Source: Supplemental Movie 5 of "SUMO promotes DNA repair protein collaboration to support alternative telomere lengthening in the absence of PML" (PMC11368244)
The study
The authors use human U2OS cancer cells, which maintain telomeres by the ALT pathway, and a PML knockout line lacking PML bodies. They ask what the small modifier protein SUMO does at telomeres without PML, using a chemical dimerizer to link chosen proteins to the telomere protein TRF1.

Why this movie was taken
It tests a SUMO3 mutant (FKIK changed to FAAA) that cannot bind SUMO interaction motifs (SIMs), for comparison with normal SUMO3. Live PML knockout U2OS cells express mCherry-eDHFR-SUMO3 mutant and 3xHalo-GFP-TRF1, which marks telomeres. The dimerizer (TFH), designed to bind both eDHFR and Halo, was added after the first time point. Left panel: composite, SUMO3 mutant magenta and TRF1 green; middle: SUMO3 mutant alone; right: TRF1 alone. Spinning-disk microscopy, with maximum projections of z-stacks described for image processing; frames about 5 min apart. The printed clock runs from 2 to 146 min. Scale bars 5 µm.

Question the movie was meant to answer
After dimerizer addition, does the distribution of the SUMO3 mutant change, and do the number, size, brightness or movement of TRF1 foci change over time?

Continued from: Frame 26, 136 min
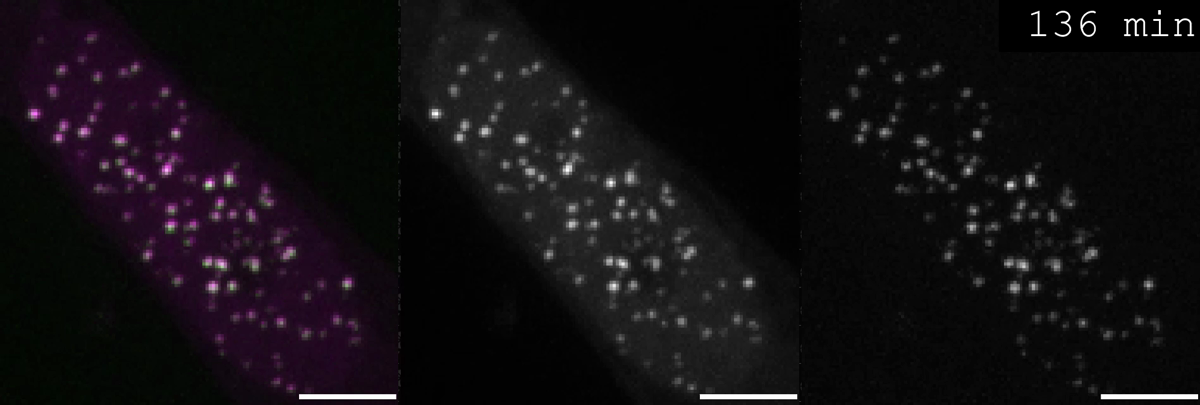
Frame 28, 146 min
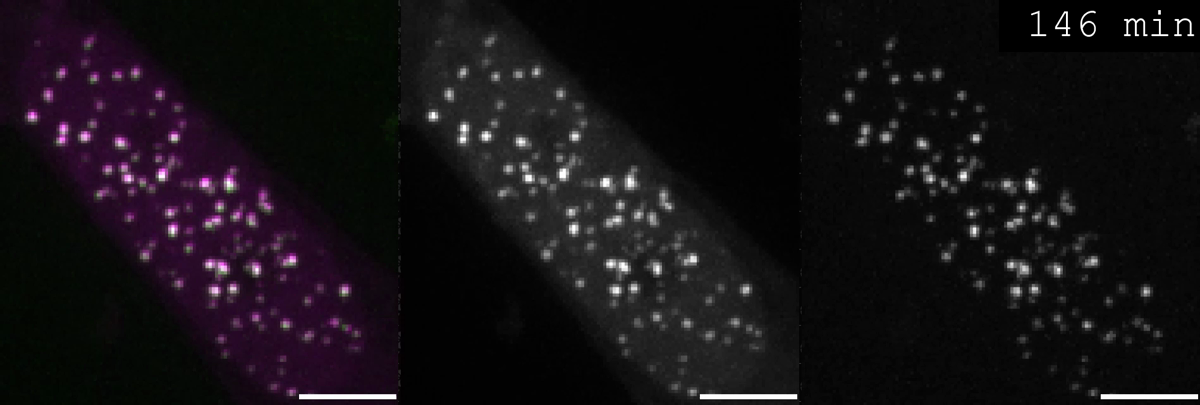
The telomeres finish the movie loaded with the SIM-binding-deficient mutant but still dispersed as many small foci. Both TRF1 and mutant foci brighten by 141 min and stay bright, so the dimming at 136 min was more likely a focus change than bleaching or release.

Individual telomeres remain mobile, though less than at the start: with whole-nucleus motion removed, a typical five-minute step has shrunk gradually from about 0.15 µm at 11–21 min to about 0.09 µm after 121 min. What slows them is not shown; SUMO loading, cell state and light exposure all remain possible. In mid-nucleus, one telomere draws away from a dimmer neighbour at 141 min and is gone from that spot by 146 min, while a tilted, two-lobed bar appears about 0.7 µm away. It probably moved there to meet another telomere, an unusually long step, although five-minute sampling leaves its identity open. Meanwhile, one of the two bright compact foci in the crowded group opens into lobes again, and a close pair near one end stays two-lobed. Dense SUMO therefore neither freezes telomeres nor visibly glues those that meet.

Across the movie, the dimerizer drives strong recruitment without net coalescence. This fits a need for SIM contacts in clustering, since tethering and SUMO's presence alone do not suffice here. Confirming that requires comparison with normal SUMO3 at similar loading, because this is one nucleus.

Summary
In ALT cells, SUMO–SIM contacts normally help assemble PML bodies that gather telomeres. This PML knockout nucleus lacks that scaffold, and the dimerizer brings a SIM-binding-deficient SUMO3 to TRF1. At 2 min the mutant is diffuse in the nucleoplasm, while TRF1 marks roughly a hundred scattered telomeric foci. Possible loading at 11 min becomes clear by 26 min. It strengthens most from 31 to 46 min, when even many dim telomeres carry mutant, and the mutant-to-TRF1 ratio levels off by about 51–56 min. Mutant foci go on to roughly double in brightness by 106 min, but TRF1 foci more than double over the same time, so this fits a shared focus-like change better than further loading. A nucleoplasmic pool remains, probably excess mutant.

Telomeres keep jostling throughout. Neighbours overlap and part, most clearly in a pair near one nuclear end that separates visibly three times between 71 and 121 min. At 146 min the loaded telomeres are still numerous, small and dispersed, as expected of tethered chromatin without lasting SUMO-driven adhesion.

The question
The mutant's distribution clearly changes: it is diffuse at 2 min, telomeric by 26–46 min, and still telomeric at 81, 121 and 146 min. TRF1 foci show no sustained fall in number or growth in size: about 80–90 are resolved at a fixed threshold at the start and about 90 at the end, and their width stays constant. Their brightness falls to less than half by 46–56 min, with faint foci temporarily lost from the count, recovers only partly by 81 min, and regains its starting level by about 101–106 min. The few large, bright foci expected from coalescence never form. Telomeres stay mobile, but the typical five-minute step falls gradually from about 0.15 to 0.09 µm. The cause is unknown; loading, cell state and light exposure are all possible.

The movie answers clearly for recruitment and the absence of strong clustering, and less surely for modest changes, because projection hides depth. In the study's normal SUMO3 movie, measured the same way, resolved foci fall by about a fifth and widen, and a boxed pair that merges stays together to the end. That contrast supports a role for SIM contacts. However, brightness and loading were not matched, and the normal SUMO2 nucleus, despite a boxed fusion, shows no net fall in foci, so single nuclei cannot settle the cause.

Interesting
1. Particular telomeres repeatedly meet the same neighbours (the end pair, 71–121 min), and two compact mid-nuclear foci stay about 1 µm apart from 71 to 146 min. Shared chromatin territories or SIM-independent ALT links could explain this. Confidence is moderate for recurrence, low for physical contact. Fast 3D tracking with chromosome-specific labels, with and without RAD52 depletion, would test it.

2. The SIM-blind mutant is already enriched in the nucleus before dimerizer (2 min). It may be conjugated to nuclear proteins or otherwise retained there. The enrichment is clear, its cause unknown. Compare mCherry-eDHFR alone and a conjugation-deficient mutant, using blots and photobleaching.

3. Loading takes tens of minutes, and brighter telomeres carry more mutant. Dimerizer entry may limit the rate, while TRF1 number sets capacity. Confidence is high for the pattern, low for the mechanism. Vary dimerizer dose, measure mutant-to-TRF1 ratios per telomere with bleaching controls, and compare with telomeric DNA content by FISH.

